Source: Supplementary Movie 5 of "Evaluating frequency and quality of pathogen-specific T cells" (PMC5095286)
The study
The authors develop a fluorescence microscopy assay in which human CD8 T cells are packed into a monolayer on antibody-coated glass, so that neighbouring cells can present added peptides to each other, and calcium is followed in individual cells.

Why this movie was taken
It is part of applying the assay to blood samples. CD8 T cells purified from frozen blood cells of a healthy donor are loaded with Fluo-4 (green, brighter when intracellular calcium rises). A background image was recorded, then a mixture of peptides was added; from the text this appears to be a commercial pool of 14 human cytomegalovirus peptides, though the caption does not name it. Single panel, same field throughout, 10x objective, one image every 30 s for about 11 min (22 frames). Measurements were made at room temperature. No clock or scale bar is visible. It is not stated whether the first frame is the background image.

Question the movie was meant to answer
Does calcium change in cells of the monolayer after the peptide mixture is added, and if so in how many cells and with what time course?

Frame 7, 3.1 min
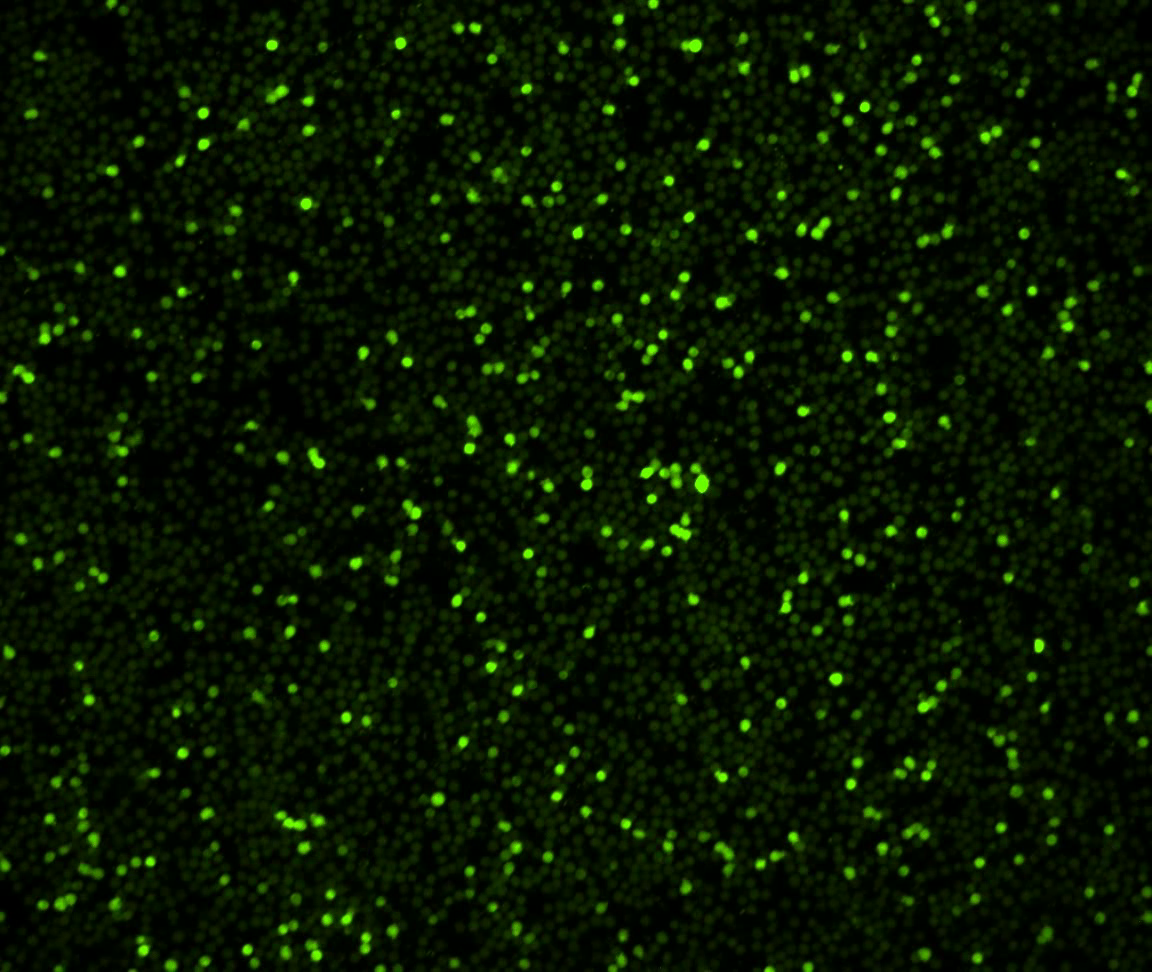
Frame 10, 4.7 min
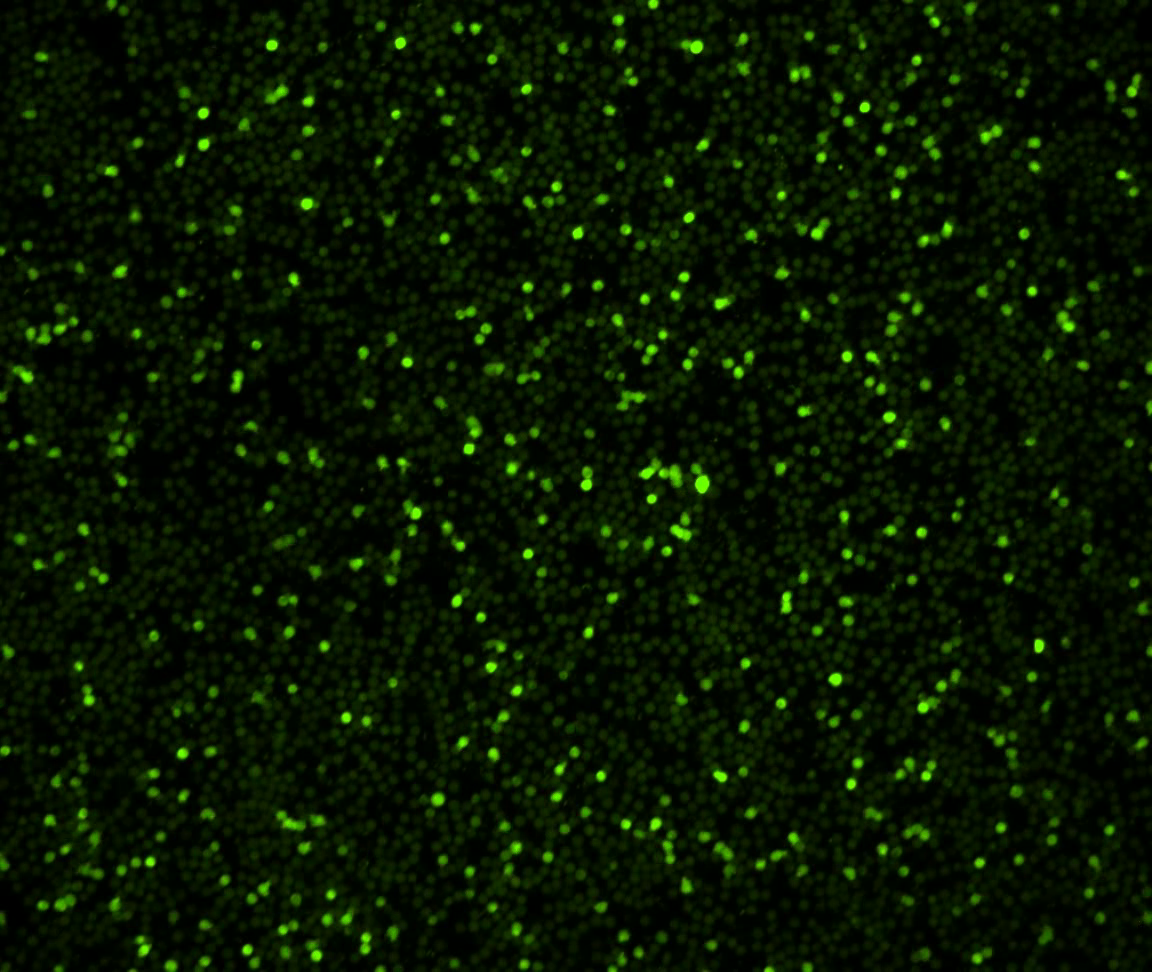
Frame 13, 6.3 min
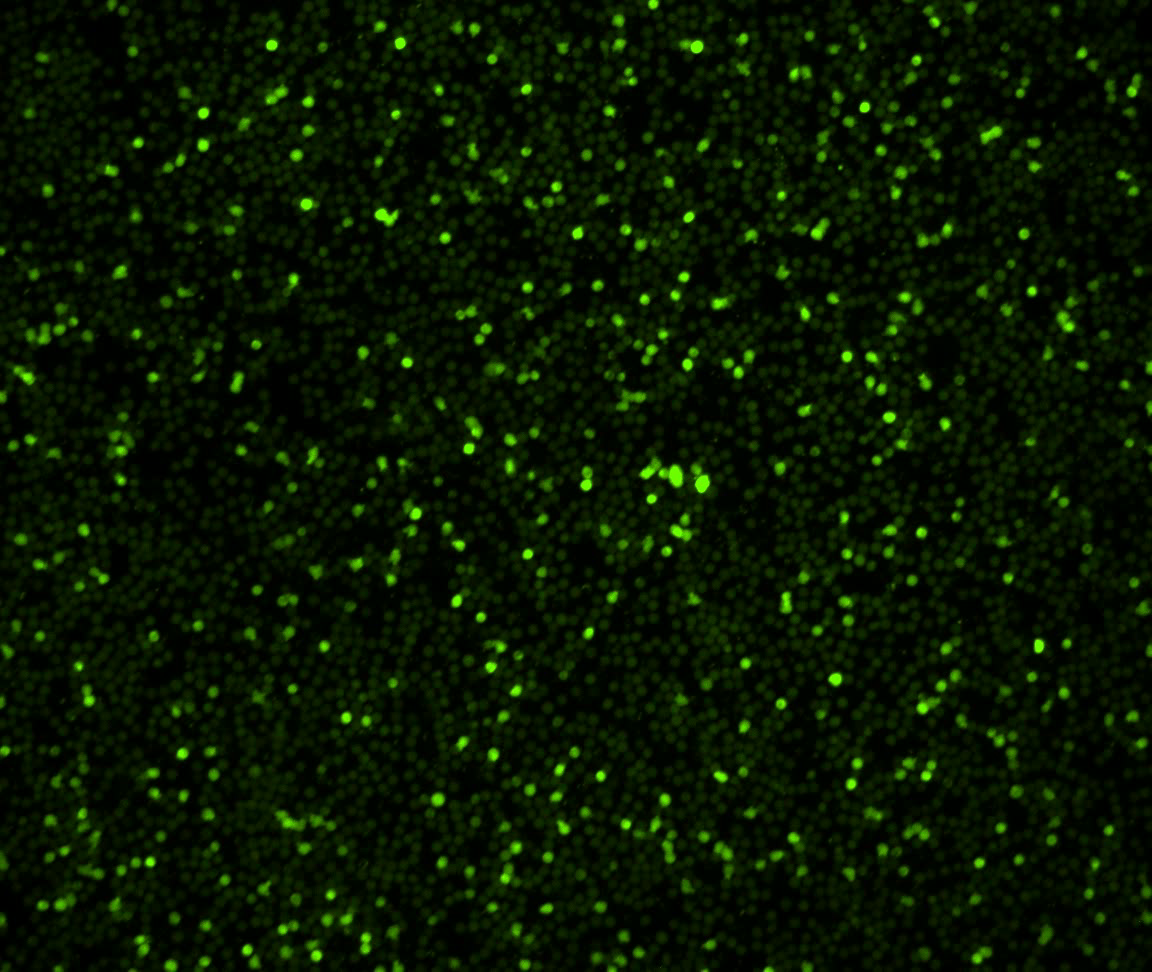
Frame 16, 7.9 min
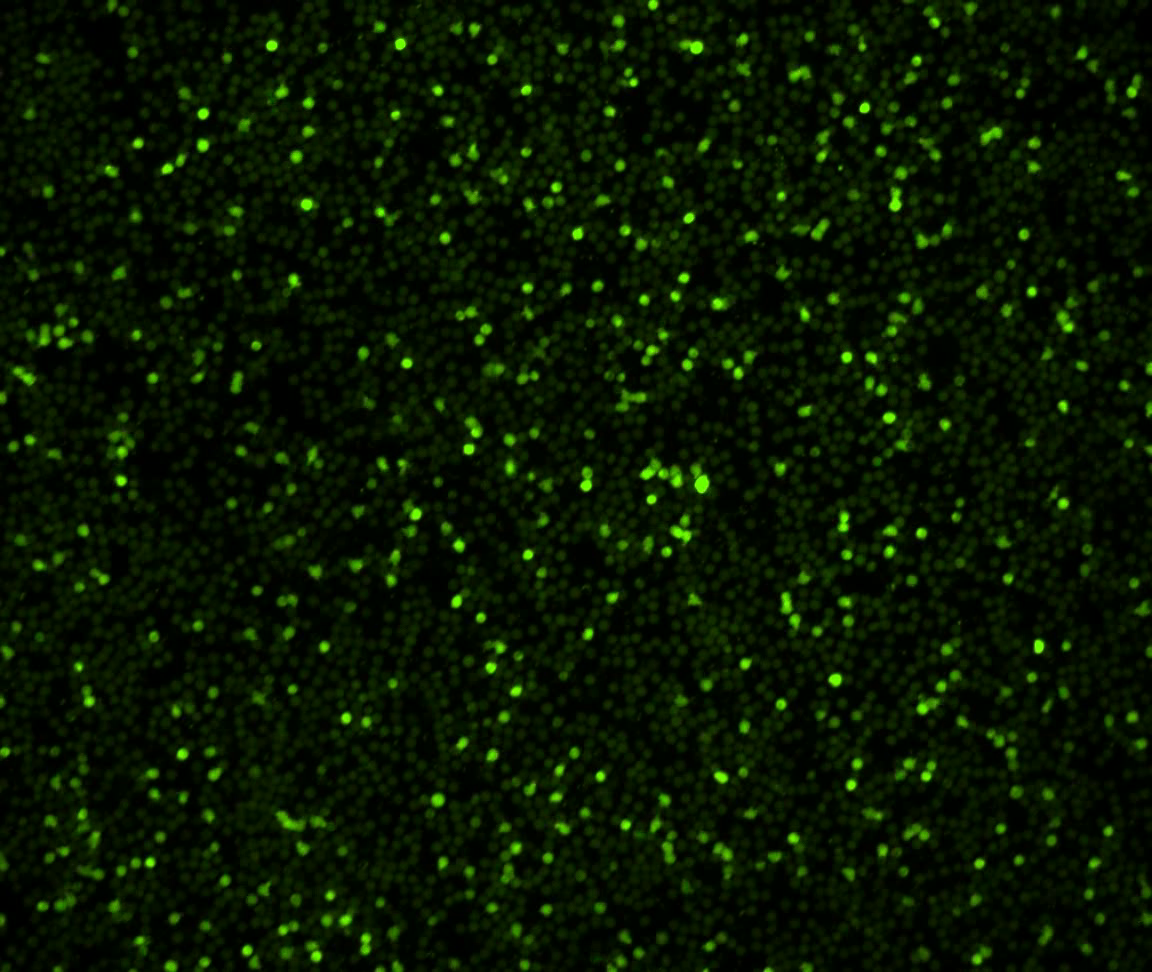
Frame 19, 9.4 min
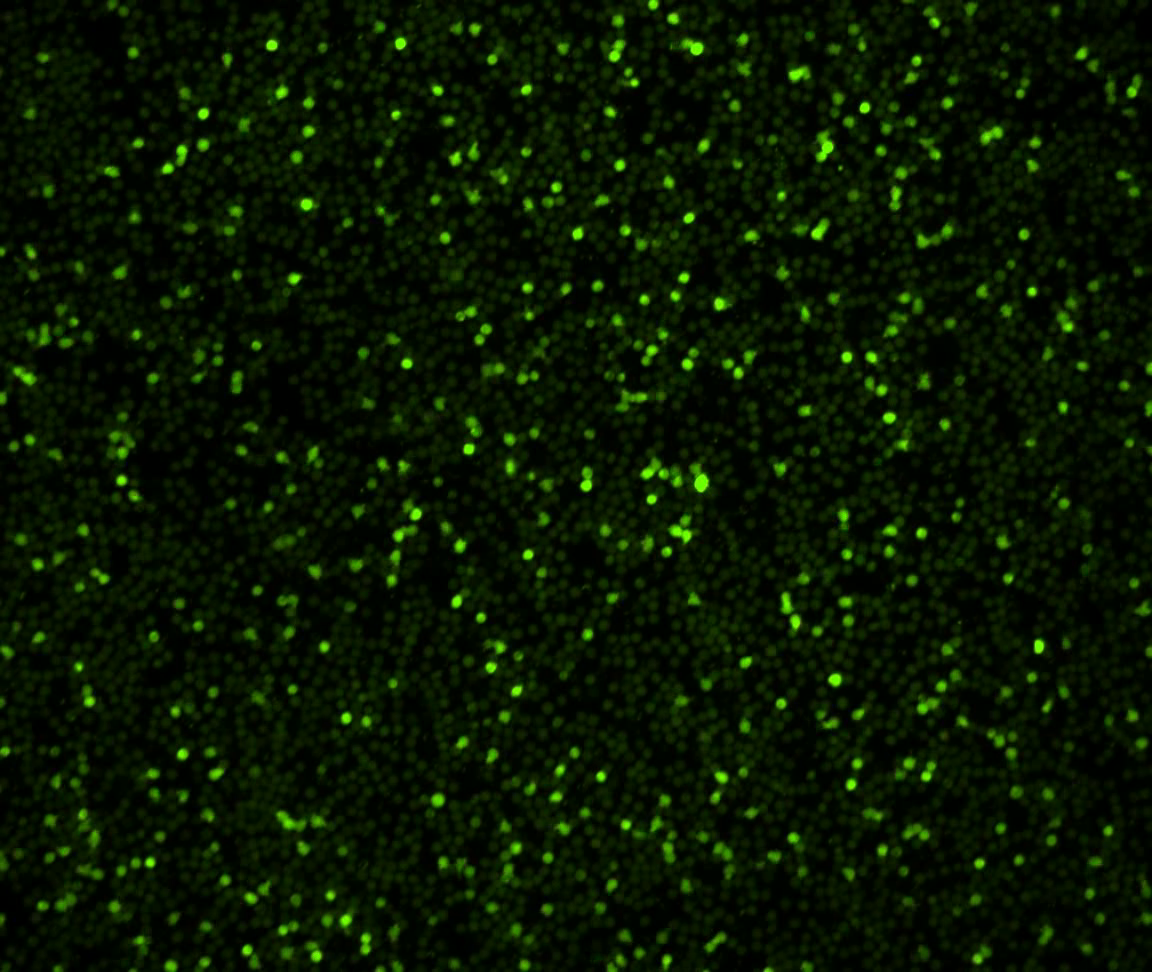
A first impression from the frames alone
Near-instant, very bright calcium flares occur only in resting cells that touch an already bright cell. Frames, by the notes' tally: eleven dim cells jump within one 30 s interval to a signal too bright to measure. All eleven touch a bright cell, although only about one resting cell in six does. All but one then fade, typically halving in one to two minutes. Ordinary recruits rise over under 30 s to about a minute and mostly hold a plateau. Established knowledge: perforin raises calcium quickly in target cells, and nucleated cells can repair the membrane. Inference: some responders may be hitting peptide-presenting sister CD8 T cells, so the assay would record killing as well as recognition and would count victims as responders. A strong late response through the T-cell receptor at that contact is the main alternative.

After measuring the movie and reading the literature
Bright calcium flares strike neighbours of responding T cells
In this one recording, all eleven of the sudden, very bright late calcium flares arose in dim cells touching a cell that had already responded to peptide, which would fit a strike on the neighbour, although no pore, toxin or cell death was measured.

The assay packs blood CD8 T cells side by side so that each can show peptide to its neighbours. Do cells that recognise peptide then act on the cell that showed it? The tests that would settle it, perforin inhibition, dye entry and degranulation, are not in these movies.

Seen. Recruits appear mainly at frames 4-5, and the early ones hold their calcium. From frame 7 another event appears: a dim, stationary cell reaches the top of the display range, usually within one 30 s interval, then fades. An automatic search returned eleven, matching the first reader. All 11 touched a bright cell, against 18% of resting cells in the same frames, and in 11/11 the brightest neighbour was a recruit that had been dim at the start; resting cells touch a recruit only 10-12% of the time. Recruits had been active for 1.6-9.4 min, and their other resting neighbours stayed unchanged. After 1.6 min the 9 testable flares retained 31-73% of peak, early recruits about 100%. Only 1 of 70 early jumps saturated in one interval.

Against. 'Only' holds for the brightest late class of this movie. Fainter fading transients touch a recruit in 3/11, at chance. Two saturating jumps before frame 7 were not scored for contact. In movie 4 the same saturating criterion gives contact in only 4/10, though still above chance (8%), and isolated bursts occur in movies 3 and 4. Late recruits as a whole are also somewhat enriched beside bright cells (23/68 v 0.187), which favours an ordinary receptor response.

Other movies. Counting fading events instead, contact with a recruit was 5/8 among bright ones in movie 4 (chance 3%, some clustered) and 7/11 in movie 3, mostly faint (chance 9%). The control gave none but contains no responders; movie 1 cannot be tested.

Inferred. A membrane hit by the recruit, probably perforin, fits best (about 50%). The nearest paper I opened shows perforin-dependent, brief, mostly survived calcium events in tumour targets; another states that killers presenting cognate peptide can be killed by sisters. What is left as new is the sister T cell in a blood monolayer as the flaring partner. A late receptor response (25%) and mechanical damage (14%) remain open, and room temperature counts against killing.

Source. The paper names mutual effector function as possible and lists bursts and transient rises as false positives, without relating them to contact. It counts at 3-4 min, before ten of the eleven flares, so the first reader's worry about inflated frequencies carries little weight.

Next: a membrane-impermeant dye, a degranulation marker, faster sampling and perforin inhibition, with contact scored blind.

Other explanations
1. Late T-cell-receptor response of a second specific cell at the contact, about 25%. For: late recruits in general touch bright cells above chance (23/68 v 0.187, P=0.002, a set that may include flares), and early recruits slightly at threshold 80 (16/57 v 0.170, P=0.025) but not at 120 (7/57 v 0.101, P=0.36). Against: early recruits almost never saturate in one interval (1/70) and rarely fade this fast. Untested: receptor blockade.
2. Mechanical damage or tugging by the elongating responder, about 14%. For: recruits change shape beside the flare cell. Against: nothing decisive; one neighbour only. Not excluded.
3. Chance cell burst or spontaneous transient, the paper's own false-positive category, about 6% for the group. For: isolated transients. Against: 11/11 contact.
4. Diffusible signal such as ATP, or spread through junctions, about 4%. Against: other neighbours of the same recruit do not change.
5. Artefact: bleed-through, drift, arriving cell, display scaling, about 1%. Against: flare is brighter than its neighbour, at a pre-existing dim position, drift about 1 px.

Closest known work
Nearest: PMC8410835 (opened, passages). Same: contact with an activated killer is followed by a brief calcium event in the contacted cell, mostly survived. Differs: tumour targets, mouse OT-I cells, and perforin-deficient controls. What is left as new: the contact-linked flare in a presenting sister T cell among unstimulated human blood CD8 T cells.
PMC6881447 (opened, passages): states that CTLs can be killed by fratricide if they present cognate peptide on MHC-I. Differs: in the passages read, no calcium imaging of victims in a blood T-cell monolayer.
PMC5302936 (abstract listing only): fratricide among TCR-transgenic CD8 T cells with CD107a as marker.
PMC5095286 (source, opened): names mutual effector function as possible, does not show it.
The 2013 Blood paper on transient perforin pores was seen only as a citation. Eight searches found no report of this case; they cover openly licensed papers only.

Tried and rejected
Rejected as causes: bleed-through, drift, arriving cells, repeated frames; chance contact; always-bright cells as the partner, 0/11 as brightest neighbour; diffusible signal.
Came out against the reading: fainter fading transients in the main movie at chance (3/11); movie 4 saturating jumps with contact only 4/10; isolated bursts in movies 3 and 4; late recruits as a whole also enriched at bright cells.
Robustness: thinning the main movie to about one frame per minute keeps the effect for bright fading flares (10/13 v 0.137).
Checks returned no output and were rerun as checks. Not done: shape measurement of flare cells, human blind scoring, contact for the two saturating jumps before frame 7.

